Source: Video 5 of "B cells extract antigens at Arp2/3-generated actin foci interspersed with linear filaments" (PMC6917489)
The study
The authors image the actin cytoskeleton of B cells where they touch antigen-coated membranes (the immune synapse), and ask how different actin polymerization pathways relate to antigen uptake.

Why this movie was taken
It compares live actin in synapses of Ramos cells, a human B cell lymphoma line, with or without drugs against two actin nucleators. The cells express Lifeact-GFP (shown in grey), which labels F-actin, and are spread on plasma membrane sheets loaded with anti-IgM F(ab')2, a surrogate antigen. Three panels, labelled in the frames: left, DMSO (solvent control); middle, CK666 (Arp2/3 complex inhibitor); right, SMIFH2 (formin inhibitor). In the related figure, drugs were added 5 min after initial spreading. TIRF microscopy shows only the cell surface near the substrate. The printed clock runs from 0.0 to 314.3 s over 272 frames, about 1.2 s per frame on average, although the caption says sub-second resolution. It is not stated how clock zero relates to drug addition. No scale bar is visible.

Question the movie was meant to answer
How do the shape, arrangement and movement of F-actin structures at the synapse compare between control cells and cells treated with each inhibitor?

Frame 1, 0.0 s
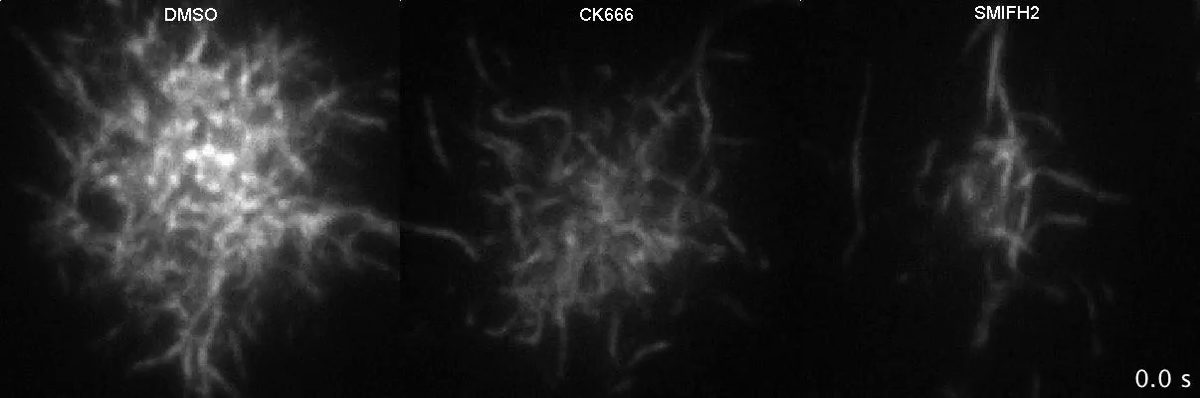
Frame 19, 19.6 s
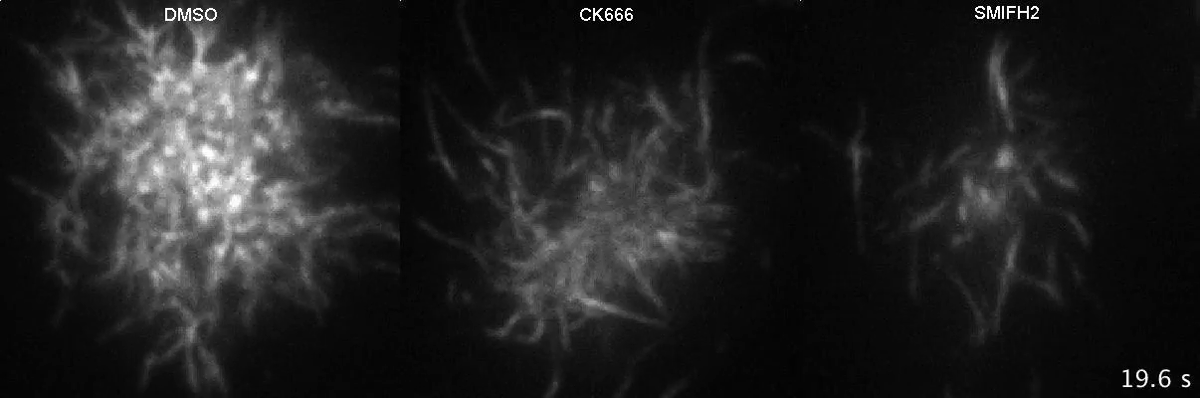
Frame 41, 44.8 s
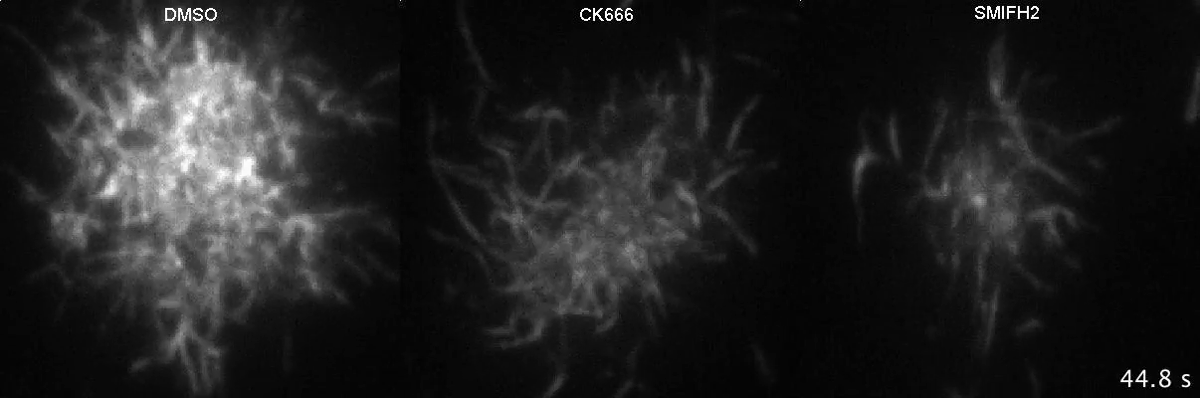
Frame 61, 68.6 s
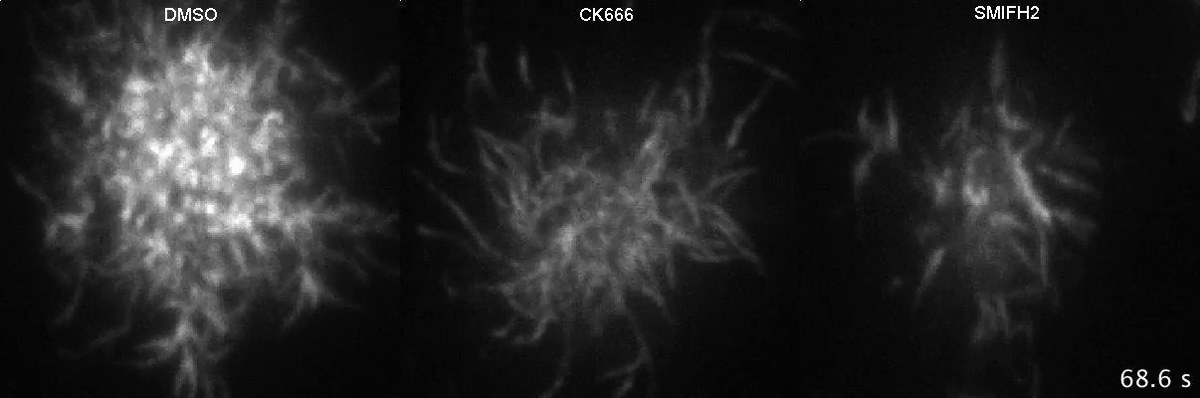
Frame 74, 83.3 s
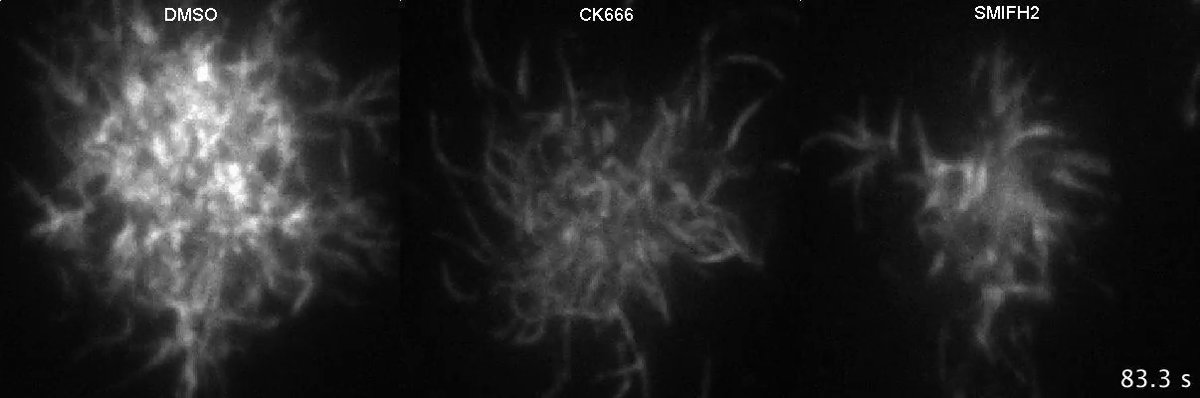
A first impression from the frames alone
One small zone repeatedly hosts the brightest control actin through the whole movie. Seen: when the close-ups are read together, many events that the notes describe separately fall in nearly the same small zone. These include the early cluster (6-34 s), the focus at 69-83 s, the edge of the actin-poor pocket (100-125 s), the large assembly at 170 s, the pair at 178-188 s, the focus at 195 s, the re-formed patches at 219-232 s, the large assembly at 242-251 s, the ring at 265-269 s, and the ridge and strand at 286-305 s. The form keeps changing but the place hardly moves. Inference: foci may not fire at random but around a lasting organiser, such as an antigen/BCR cluster, a patch of retained WASP/N-WASP activators, an internalisation site or the centrosome side of the cell. This is broader than the single off-on recurrence in the notes. Uneven TIRF illumination, tighter contact there, or eye bias toward bright spots could also produce it.

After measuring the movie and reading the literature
A steadily brighter actin patch, not a focus-maker
In one control B cell, an off-centre patch of the contact stays modestly richer in actin signal for most of five minutes, but after correction for that brighter background new actin spots start there no more often than elsewhere, so this cell gives no evidence that the patch launches them.

The first reader proposed that one small zone of the control cell repeatedly hosts the brightest actin, perhaps because a lasting organiser makes foci fire there. The test for the cause cannot be run: this cell has no antigen, contact, activator or illumination image.

The place is real in this one cell. A region about 42 px right of centre is above the 90th percentile of equal discs in 71% of frames, with a dip around frames 50-85. Persistence beats block-shuffled controls up to 68-frame blocks but not 91-frame blocks (p=0.074), so slow chance wandering is not excluded. The description is too strong: the single brightest spot is there in roughly 60% of frames, 3 of 10 listed events peak elsewhere, and other zones are nearly as persistent.

What makes the zone bright is mostly a raised floor. Against sites equally far from the edge, its mean is 18% higher and its 5th-percentile level 22% higher; overall variability is unchanged and fast relative fluctuation is ordinary. The reader's refutation test asks about focus births after correction. At a high fixed cut, births are 1.9 times uniform there, in both halves of the movie. With local-background correction the ratio is 0.39-0.99 in 6 of 6 settings. Injected foci show that a large excess would be seen, but one under about 30% might be missed.

Births are nonetheless not wholly uniform. A different disc, some 95 px away, has a corrected excess in 6 of 6 settings. So placement may be mildly uneven, but not around the bright zone.

Similar lasting bright and dim zones appear in 4 of 5 other movies, all Ramos; the mouse cell shows them weakly. In two, Lifeact maps match DIAPH1 and ARPC2 (0.93, 0.86), fitting a shared factor such as contact or network density, though bleed-through is possible. Antigen matched above chance in the mouse cell but not the Ramos cell.

The paper calls foci stochastic and, in the text read and the four figures viewed, does not map recurrence. Stable actin foci at tight contact are known in germinal-centre B cells, and ligand dots can position foci in T cells. I read this as an ordinary actin-rich patch whose raised background makes passing foci look concentrated. The uneven births and the lost map memory in one SMIFH2 cell are leads only.

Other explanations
1. Lasting local organiser of focus births in this zone (antigen/BCR cluster, WASP/N-WASP, uptake site, centrosome side), about 10%. For: bright births x1.87 at a fixed cut, in both halves; in mouse video 2 the Lifeact map correlates 0.62 with antigen (shift null -0.49 to 0.46). Against: ratio 0.39-0.99 after background correction in 6 of 6 settings; in Ramos video 11 the antigen correlation, 0.43, is within its null (-0.69 to 0.47). Caveat: dividing by local background can remove part of a real effect, and a rise under 30% could be missed.
2. Fixed uneven illumination or fringe, about 10%. For: fast fluctuation scales with the mean. Against: overall SD does not (x0.98), and the zone's rank dips to 0.81 around frames 50-85. No cell-free reference, so not excluded.
3. Chance slow wandering, about 10%: p=0.074 with 91-frame blocks.
4. Selection of bright events by eye: contributory, since 3 of 10 listed events are not at the frame maximum; it cannot explain the high time-mean.
5. Drift, bleaching, repeated frames or saturation: rejected as main cause.

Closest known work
Nearest: PMC8236648 (opened). Mouse germinal-centre B cells on lipid bilayers; stable central Lifeact/phalloidin foci coincide with close membrane apposition in IRM and need WASp. Same: lasting actin-rich regions linked to tight contact. Differs: cell type, substrate, discrete foci. Left as new here: only a raised-background patch in one Ramos cell on membrane sheets, cause untested.
PMC4355629 (opened): T cells on printed anti-CD3 dots make Arp2/3-dependent foci at the dots. Same: ligand can set place. Differs: engineered dots; here no ligand image and no corrected enrichment in the zone.
PMC10715734 (opened): N-WASP-driven inner foci that move centripetally in mouse splenic B cells. Differs: moving foci.
PMC6917489 (source, opened): foci described as stochastic.
PMC12936205 (abstract only): actin waves moving microclusters; not a fixed zone.

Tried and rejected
Unique zone: rejected; 24 of 248 sites exceed the 25-frame-block null, 2 with 68-frame blocks, 0 with 91. Birth enrichment in the zone after local normalisation: absent in 6 of 6 settings, also at the brightest-spot point (225,173). Wholly uniform births: also rejected, the excess lies elsewhere. Longer focus life in the zone: mean 11.7 against 10.1 frames, 9.2 against 7.6 (relative cuts), up to 11.8 against 8.1 (fixed cut); consistently longer, not tested, and linking is easier in dense signal. Antigen match in video 11: within its null. DiI match in fig6-video1: 0.61 with a Lifeact mask, 0.24 with a DiI mask, no shift null, not used. A weaker first positive control recovered only 21 of 67 injected foci. One script failed on array size and was rerun. My first draft swapped the coordinates of the densest corrected disc; it is x 150, y 220.

